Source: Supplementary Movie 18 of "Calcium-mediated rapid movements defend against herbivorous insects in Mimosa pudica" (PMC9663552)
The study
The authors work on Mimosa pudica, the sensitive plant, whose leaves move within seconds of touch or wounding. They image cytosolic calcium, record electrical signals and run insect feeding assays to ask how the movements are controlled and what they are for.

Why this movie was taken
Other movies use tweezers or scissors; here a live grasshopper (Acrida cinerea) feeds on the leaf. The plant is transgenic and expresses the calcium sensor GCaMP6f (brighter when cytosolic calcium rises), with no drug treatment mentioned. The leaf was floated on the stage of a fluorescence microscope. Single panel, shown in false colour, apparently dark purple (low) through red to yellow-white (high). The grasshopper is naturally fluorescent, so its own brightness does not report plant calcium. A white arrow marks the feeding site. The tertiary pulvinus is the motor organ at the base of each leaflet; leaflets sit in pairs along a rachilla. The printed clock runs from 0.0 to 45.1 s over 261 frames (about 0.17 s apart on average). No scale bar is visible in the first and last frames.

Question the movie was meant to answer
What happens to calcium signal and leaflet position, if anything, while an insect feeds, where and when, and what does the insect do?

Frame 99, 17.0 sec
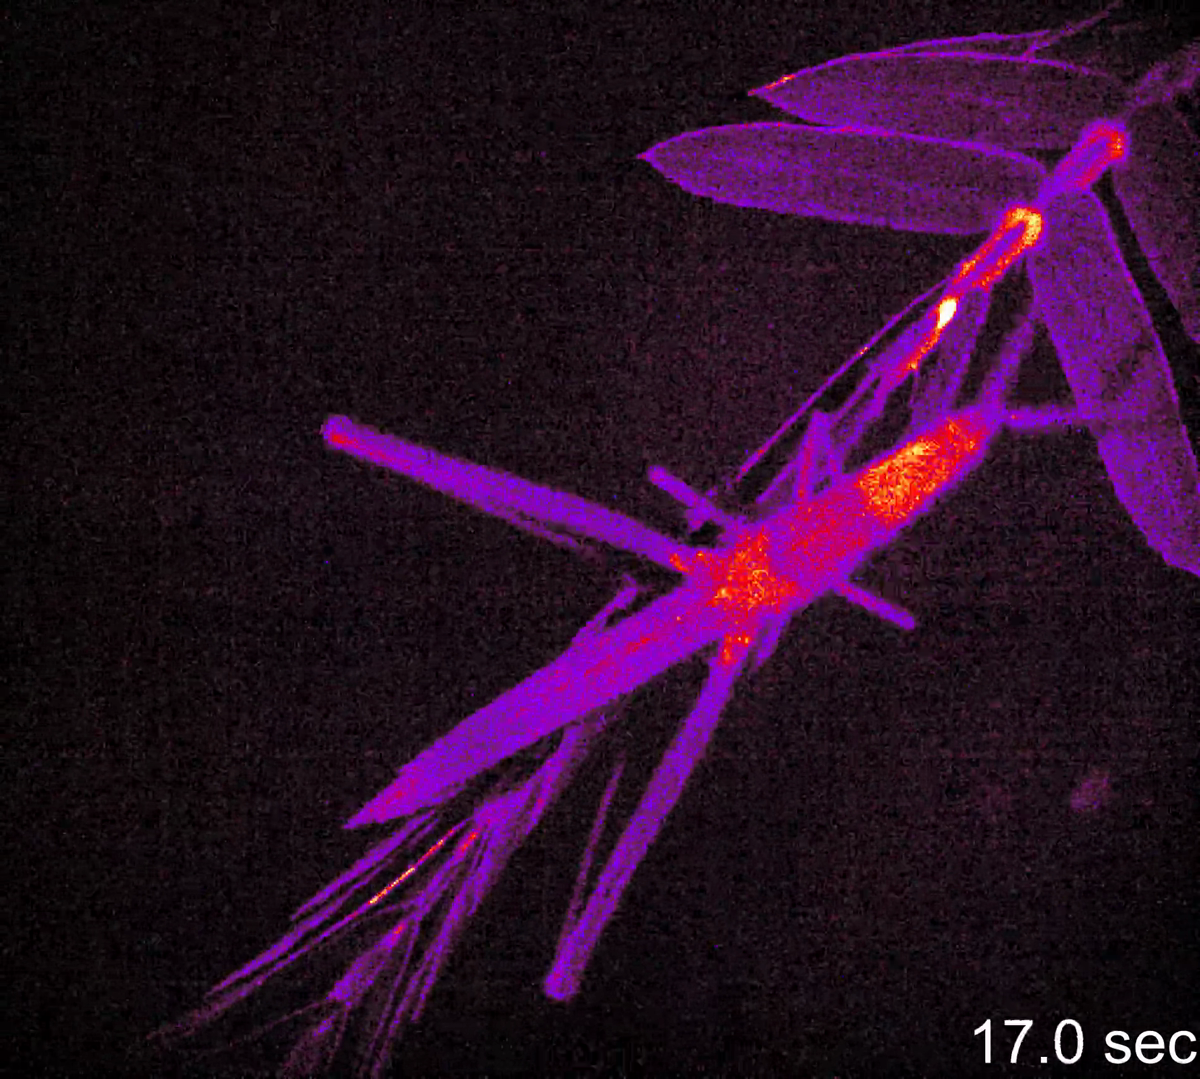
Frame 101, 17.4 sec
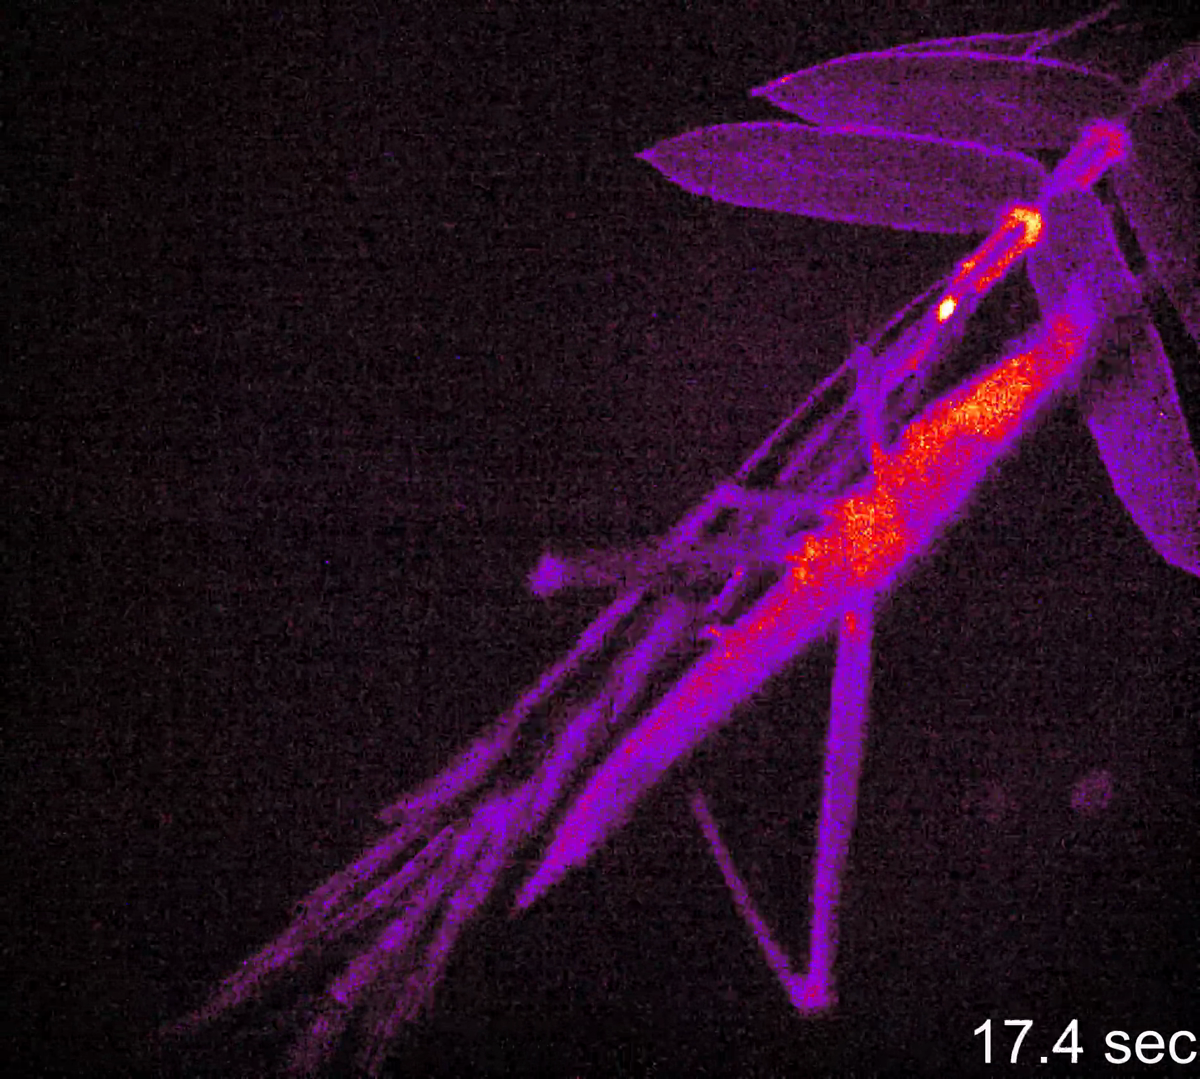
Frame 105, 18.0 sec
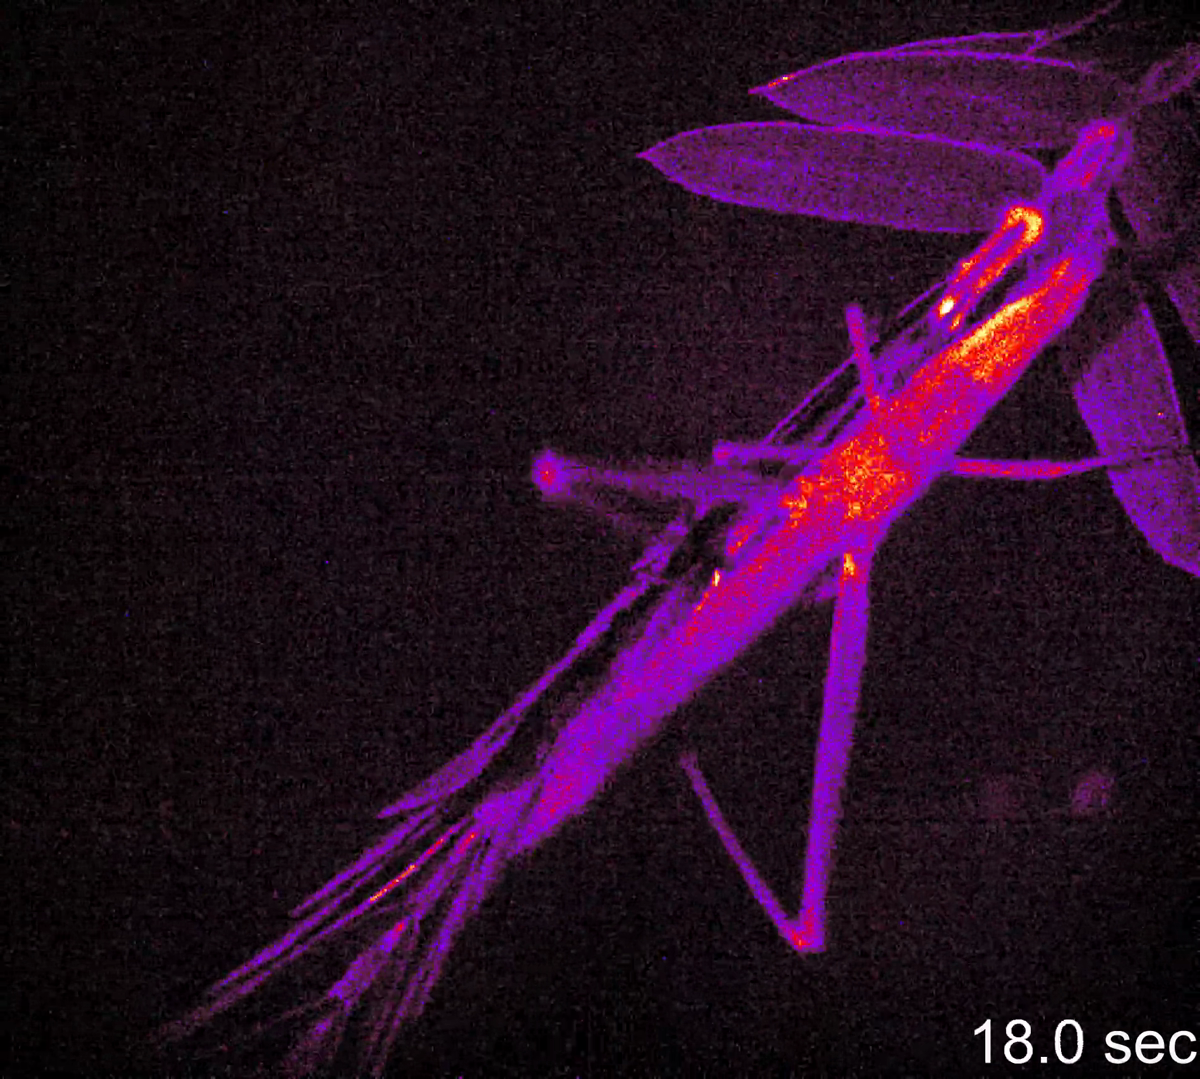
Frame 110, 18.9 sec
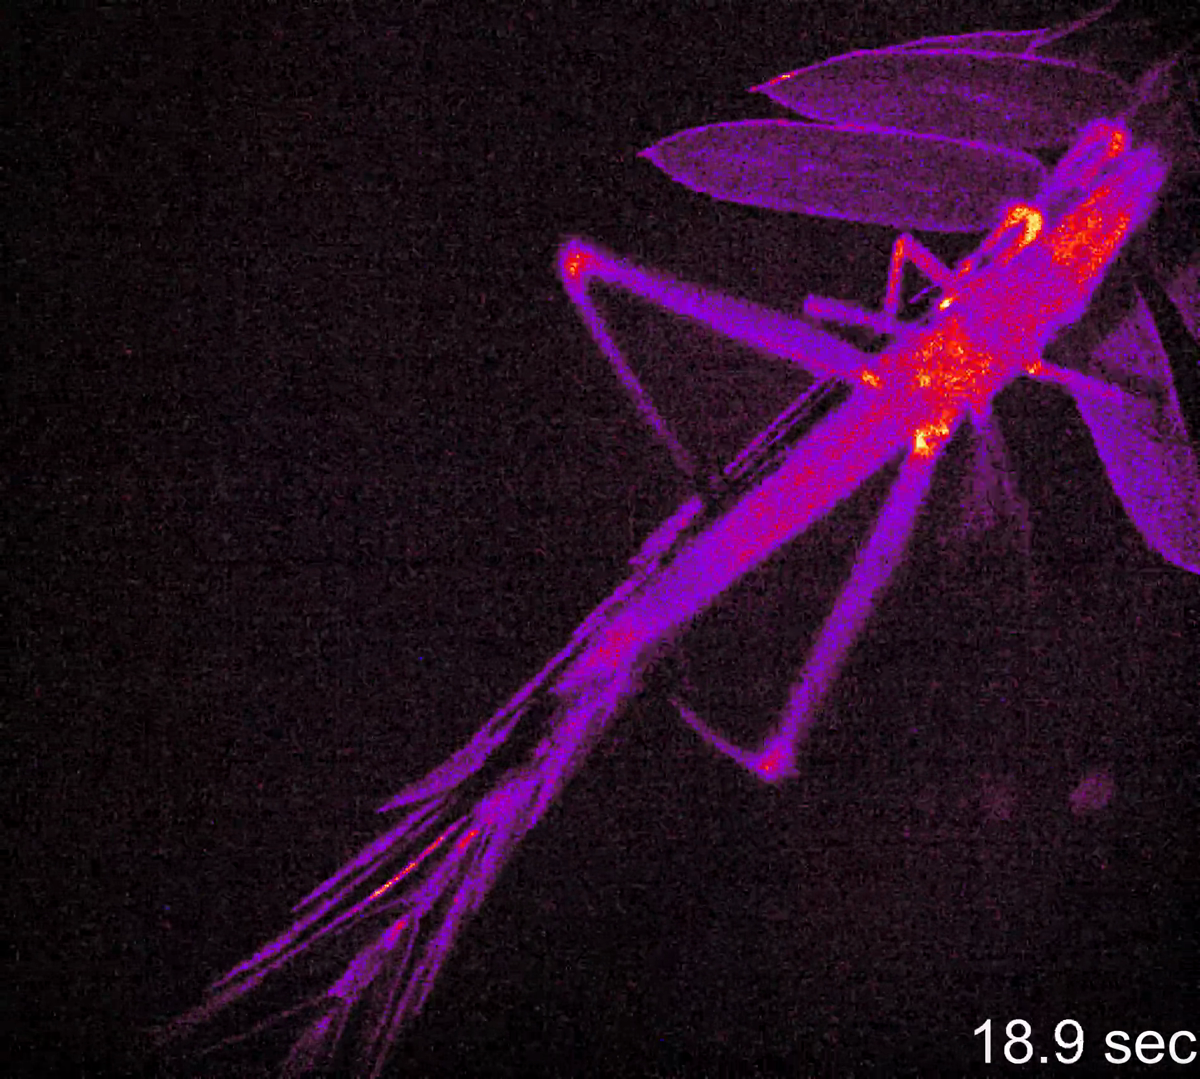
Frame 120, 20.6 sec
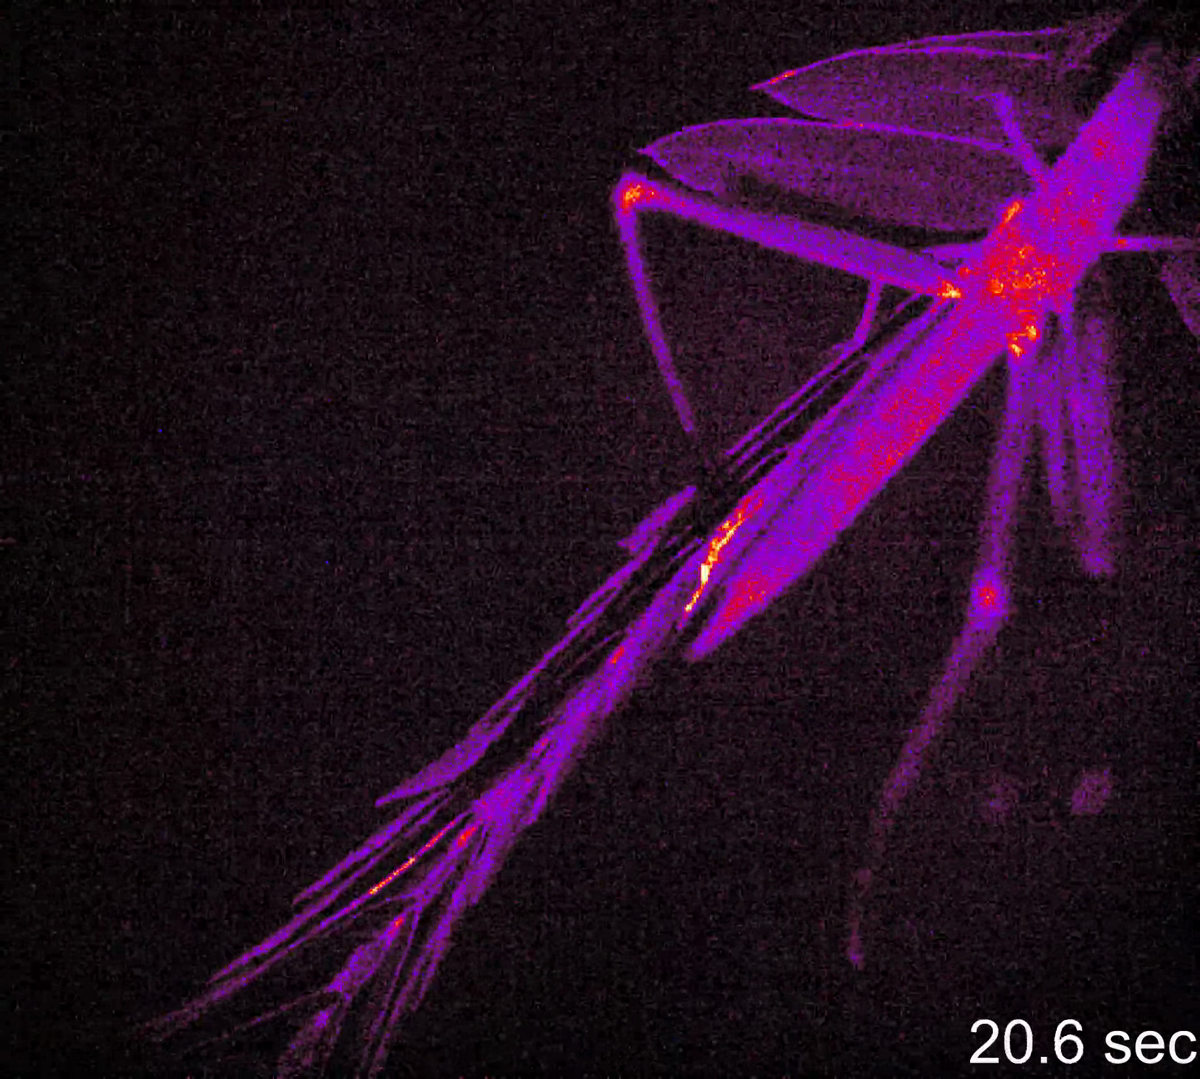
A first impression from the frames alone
Closure spreads slowly and one side at a time, with partners in a pair uncoupled for about 4 to 6 s. Seen: the eaten leaflet's pulvinus jumps at about 16.2 s and the same-side pulvinus one node toward the base at about 20.3 s. The third node is bright by about 22.7 s. The opposite leaflets of nodes two and three fold only at about 26.4-27.2 s and 27.4-27.9 s. Earlier notes put the other feeding movie at about 0.4-0.7 s per node, with partners mostly folding together. A fast signal running down a shared rachilla should not leave one side open this long. Inference: the signal may travel in separate vascular strands on each side, it may be weakened in recently stimulated tissue, or the walking insect may fire leaflets one by one. These have different consequences, because a one-sided channel would let the leaf close only the side under attack.

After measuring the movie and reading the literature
Mimosa leaflet partners sometimes close seconds apart
In one sensitive-plant leaf, while a grasshopper fed, the leaflets on its side switched on one by one every 2.4 to 3.9 seconds and two of their opposite partners folded only about 4.5 to 6 seconds later, although a minute earlier four of five pairs on the same leaf had switched on almost together.

Mimosa leaflets sit in pairs, and a travelling electrical and calcium signal normally folds them pair by pair. The first reader saw a slow, one-sided spread in the feeding movie.

What caused it is untested: no insect-free bite or electrical record exists for this leaf, and the insect hides some pulvini. What is seen comes from one leaf.

The observation holds. The eaten leaflet's pulvinus brightens at 16.3 s, the next on the same side at 20.3 s, the third at 22.7 s, and a fourth node, side unknown, at 25.8 s. The third is hidden by the head until it appears, but its leaflet is still until then. The second node's opposite leaflet starts folding at about 26.5 s; the third node's opposite pulvinus shows a small, brief rise at 27.2 s, with motion at 27.4 s. Partner lags are about 6 and 4.5 s, in 2 of 2 pairs that could be timed. The two opposite leaflets follow each other by 0.7 s.

Movie 17 shows the same leaf about a minute earlier (matching node positions; Fig. 4 clock). There 4 of 5 pairs fired within one frame, at 0.5-0.7 s per node. At the fifth, the left lobe saturated and the right did not respond; the wave went no further. That open leaflet is the one eaten in Movie 18. Touch and scissors movies show partners folding together, so no independent leaf repeats the effect.

Of the first reader's ideas, weakening after recent stimulation is weakest, since the node beyond the failure had shown no calcium rise. Side-specific conduction is supported by Movie 17's last node and the quick left sequence, but most pairs there fired together. Insect triggering is mixed: 2 of 6 events fall in the frame where the resting insect starts moving; the first firing clearly precedes movement, and the fourth node and both left folds show no movement step. A wound signal of about 1 mm/s along the bitten side fits those other events nearly as well. I put insect-timed firing at 0.4 and the wound signal at 0.35.

Movie 2 stalls for about 9 s after wounding with no insect, yet partners then fold together, so a stall alone does not separate sides.

The paper pictures these events in Fig. 4 but, in the text read, does not time or discuss them. PMC11516152 already reports unequal timing of the two leaflet rows and proposes independent side pathways after Bose. What remains new is calcium in one pulvinus of a pair without its partner, with lags of seconds, in one leaf.

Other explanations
1. Slow wound signal along the bitten side only (0.35). For: about 1-1.5 mm/s (about 3.7 mm per node, Fig. 4 scale bar), near the paper's vein wave of 1.31 mm/s; steady progress toward the base; fits the 4 events without an insect step. Against: rachilla waves in the paper run at 3-4 mm/s; no travelling rachilla signal could be followed under the insect.
2. Side-specific strands (about 0.45 that they contribute; compatible with either cause). For: Movie 17's last node; n2L to n3L in 0.7 s (a single interval). Against: 4 of 5 Movie 17 pairs fired within one frame, so the sides are usually coupled or driven together. No strand was imaged.
3. Refractoriness after the first wave (0.15). For: second episode about 60 s after the first (Fig. 4 clock), interval untested. Against: n2 showed no rise in Movie 17.
4. Left leaflets fired earlier but were held by the leg (0.1). Against: n2L low at frame 118; n3L spot first seen at 158. Not excluded for n2L while hidden.
5. Occlusion or display artefact (below 0.05).

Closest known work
Nearest: PMC11516152 (opened; Adv Sci 2024). After a neighbouring pinna is cut off, the near leaflet row folds before the far row (0.43/0.15 s against 1.1/0.63 s, two of three samples); it proposes independent pathways per side, citing Bose's two strands, and shows single leaflets folding alone to air pulses. Same: uncoupled sides and the proposed mechanism. Left as new: partner lags of seconds, calcium seen in one pulvinus of a pair without the other, and one-sided failure at the end of a wave, in one leaf.
PMC9663552 (opened): the source, same data without the timing.
PMC7284940 (opened): review; passages read do not cover partner lag.
PMC10198565 (abstract only): action potentials failing at the branch-stem junction; different organ.
PMC10283940 (opening only): 1849 report of leaflets closing pair by pair.
Bose's original was not opened.

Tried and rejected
Whole-stack difference ran out of memory, repeated in pieces. Leg contact could not be scored leaflet by leaflet; the whole-frame motion index gave 2 of 6 coincidences, which weakens the contact idea. The n3L tip correlation was useless because the insect overlies it. Refractoriness set aside after Movie 17 showed no rise at n2. Movie 2 has a stall of about 9 s between the first and second nodes without an insect (frames 31 and 85), but both partners then fold together: a stall alone does not uncouple partners, which counts against poor conduction as a full explanation.

